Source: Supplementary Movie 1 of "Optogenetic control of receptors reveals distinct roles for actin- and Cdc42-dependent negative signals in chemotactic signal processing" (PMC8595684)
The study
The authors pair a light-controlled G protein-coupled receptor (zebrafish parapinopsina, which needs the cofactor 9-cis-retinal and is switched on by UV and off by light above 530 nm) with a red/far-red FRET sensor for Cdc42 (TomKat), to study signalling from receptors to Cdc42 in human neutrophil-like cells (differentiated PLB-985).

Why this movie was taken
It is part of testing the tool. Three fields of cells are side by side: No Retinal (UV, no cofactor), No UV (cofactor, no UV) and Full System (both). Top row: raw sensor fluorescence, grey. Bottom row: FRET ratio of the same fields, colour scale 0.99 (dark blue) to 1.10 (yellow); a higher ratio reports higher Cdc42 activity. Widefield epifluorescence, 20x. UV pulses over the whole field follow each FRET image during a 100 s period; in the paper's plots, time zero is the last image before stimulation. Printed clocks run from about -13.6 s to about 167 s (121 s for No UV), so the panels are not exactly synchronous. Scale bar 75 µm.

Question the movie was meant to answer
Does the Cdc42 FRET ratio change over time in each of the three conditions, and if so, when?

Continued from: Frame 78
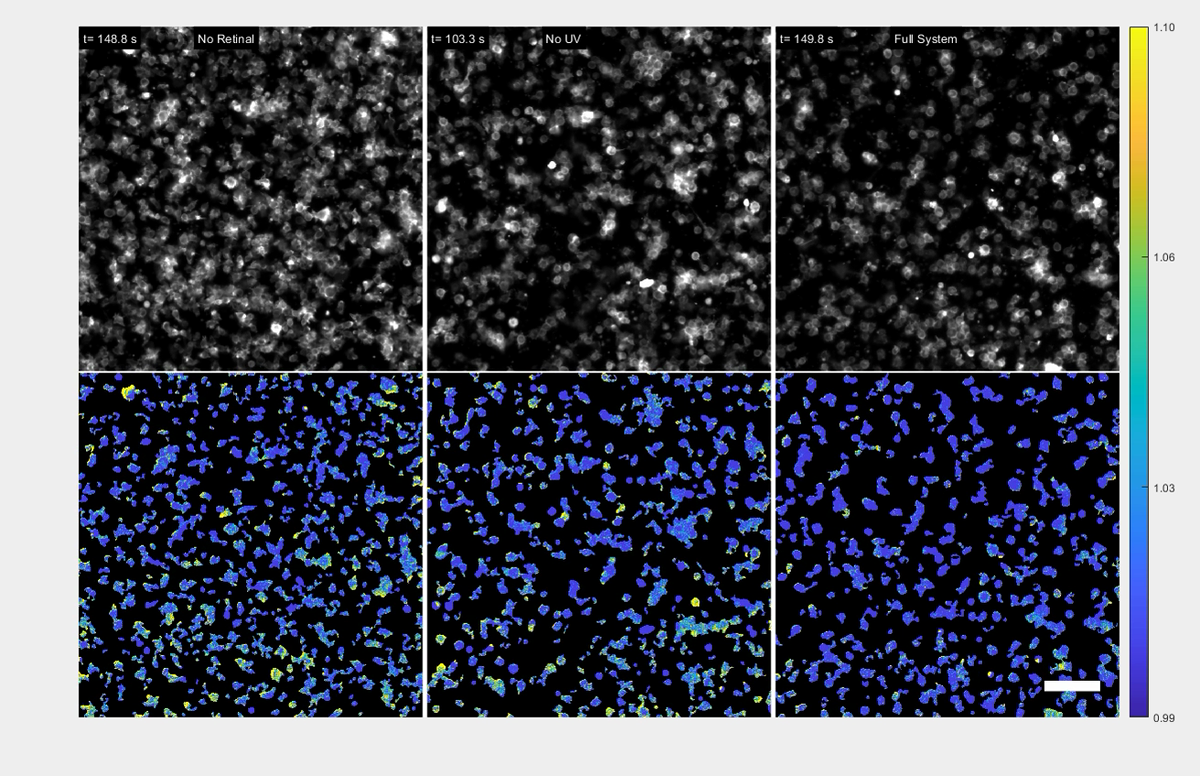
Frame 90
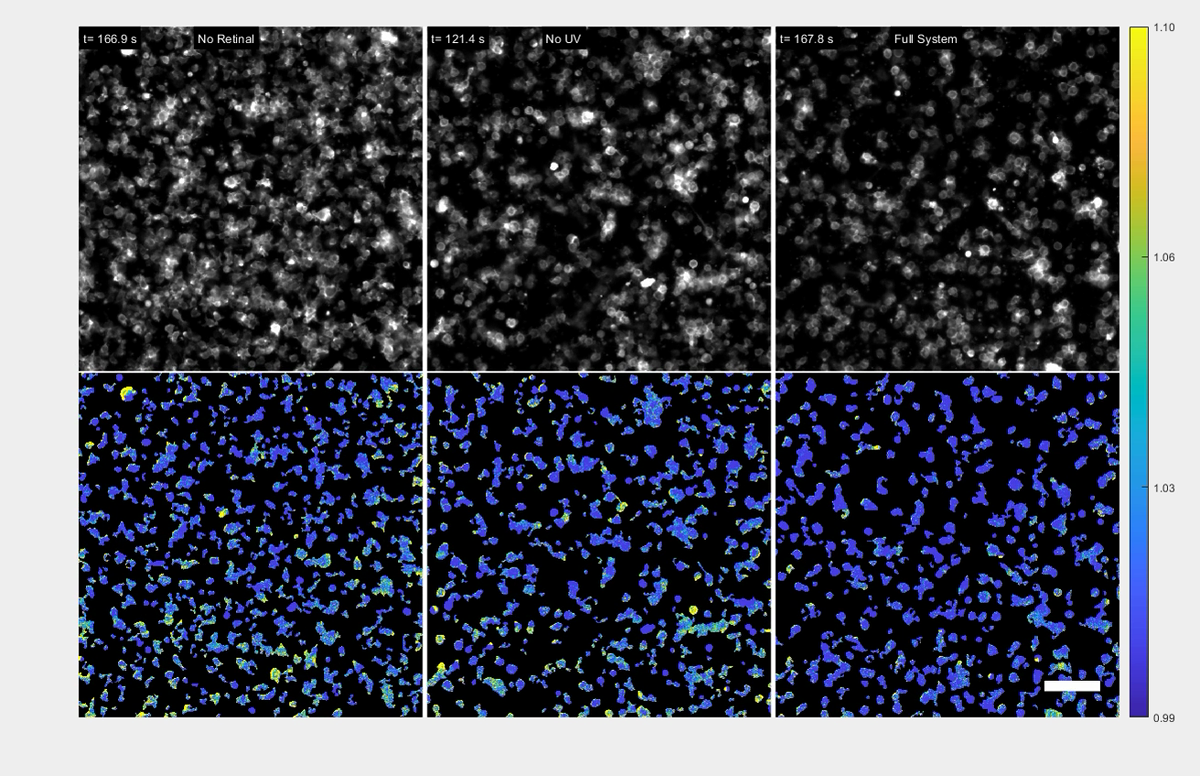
Cdc42 in the Full System cells stays at its floor to the end of the movie. Between 149.8 and 167.8 s interiors remain low, the same scattered rims and edge cells read higher, and the field average does not recover: it remains below the unstimulated level by about an eighth to a seventh of the peak rise. Over 70 s without UV brings no rebound, as expected if parapinopsina stays off. Loading is perhaps still held slightly below its usual basal rate by slow inhibition, but drift in this field could add to the offset.

No UV cells are still flat at 121.4 s, so this control now spans the whole rise, partial adaptation and switch-off. No Retinal cells keep crawling and reshaping through 166.9 s; their average slips only slightly late on, by about a twentieth of the Full System's peak rise.

Only cofactor plus UV therefore drives Cdc42: up by the first image at 3.9 s, peaking near 16 s, declining to about 40% of the peak rise during pulsing, then back to baseline within 13 to 16 s of its end and slightly below afterwards. That fits reversible receptor input, although the intermediates between receptor and Cdc42 were never seen.

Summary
In these neutrophil-like cells, UV and 9-cis-retinal together make parapinopsina an active receptor. It probably signals through Gi and Gβγ to exchange factors that load Cdc42 with GTP, while GAPs reverse the loading; TomKat reports only the Cdc42 end of this chain. Before stimulation, Cdc42 activity was low in all three fields, highest in No Retinal and lowest in Full System. Full System cells responded by the first image after pulsing began (3.9 s), first most strongly at their rims, and peaked near 16 s, when interiors had almost caught up. Activity then fell steadily although pulsing continued: to about 80% of the peak rise at 34.8 s, 60% at 59.4 s, 44% at 81.0 s and 40% at 90.4 s. The UV marker disappeared between 90.4 and 93.5 s, and the ratio was back at baseline by about 106 s. This fits sensor light switching the receptor off while GAPs clear Cdc42-GTP. Cdc42 then settled slightly below its starting level by about 130 s and stayed there to 167.8 s. Both controls kept their baseline patterns, with only local changes as cells moved.

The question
The Cdc42 FRET ratio shows a large field-wide change only in the Full System. It rises by 3.9 s, peaks near 16 s about 0.03 above baseline, declines to about 40% of that rise during pulsing and returns to baseline 13 to 16 s after UV stops. The field averages of No Retinal through 166.9 s and No UV through 121.4 s drift by no more than about a twentieth of the Full System's peak rise. The frames at 0, 3.9, 16, 34.8, 90.4, 98.7, 106 and 131.7 s show the rise and return. The movie answers clearly whether and when the ratio changes. Sizes are approximate, because they are read from a colour scale whose top is reached by the brightest cells, and the intermediates are not shown.

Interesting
Cdc42 activity declines from about 16 s onward under continued pulsing. This could be adaptation at Cdc42 (GAPs, weaker exchange-factor input), receptor desensitization (a receptor kinase helps inactivate parapinopsin in zebrafish pineal cells, PMC7881645) or fewer active receptors per pulse. I am confident of the decline, not its cause. Varying UV dose, and imaging a G-protein sensor in parallel, would separate these.

Cdc42 ends below its starting level, by about an eighth to a seventh of the peak rise, across most of the Full System field and without a comparable fall in either control. The paper's single-pulse movie (Supplementary Movie 3) also shows a small dip below baseline in both stimulated fields. Slow inhibition that outlasts the input would explain this, as inferred for Rac in HL-60 cells (PMC12874148). My confidence in the dip is moderate to high, in its cause low; field-specific drift remains possible. Raw, background-corrected traces, longer recordings and a second pulse train after different delays would test it.

Cells respond unequally: nearly all of the field responds, but a minority of cells stay low, and one side of the field reads higher before, during and after stimulation. Receptor level, cofactor uptake or prior polarity could set sensitivity, and uneven illumination or background probably adds to it. The early rim bias could be an edge artefact. Tracking cells through repeated stimulation while measuring receptor level, with TIRF and a non-binding sensor control, would test both.

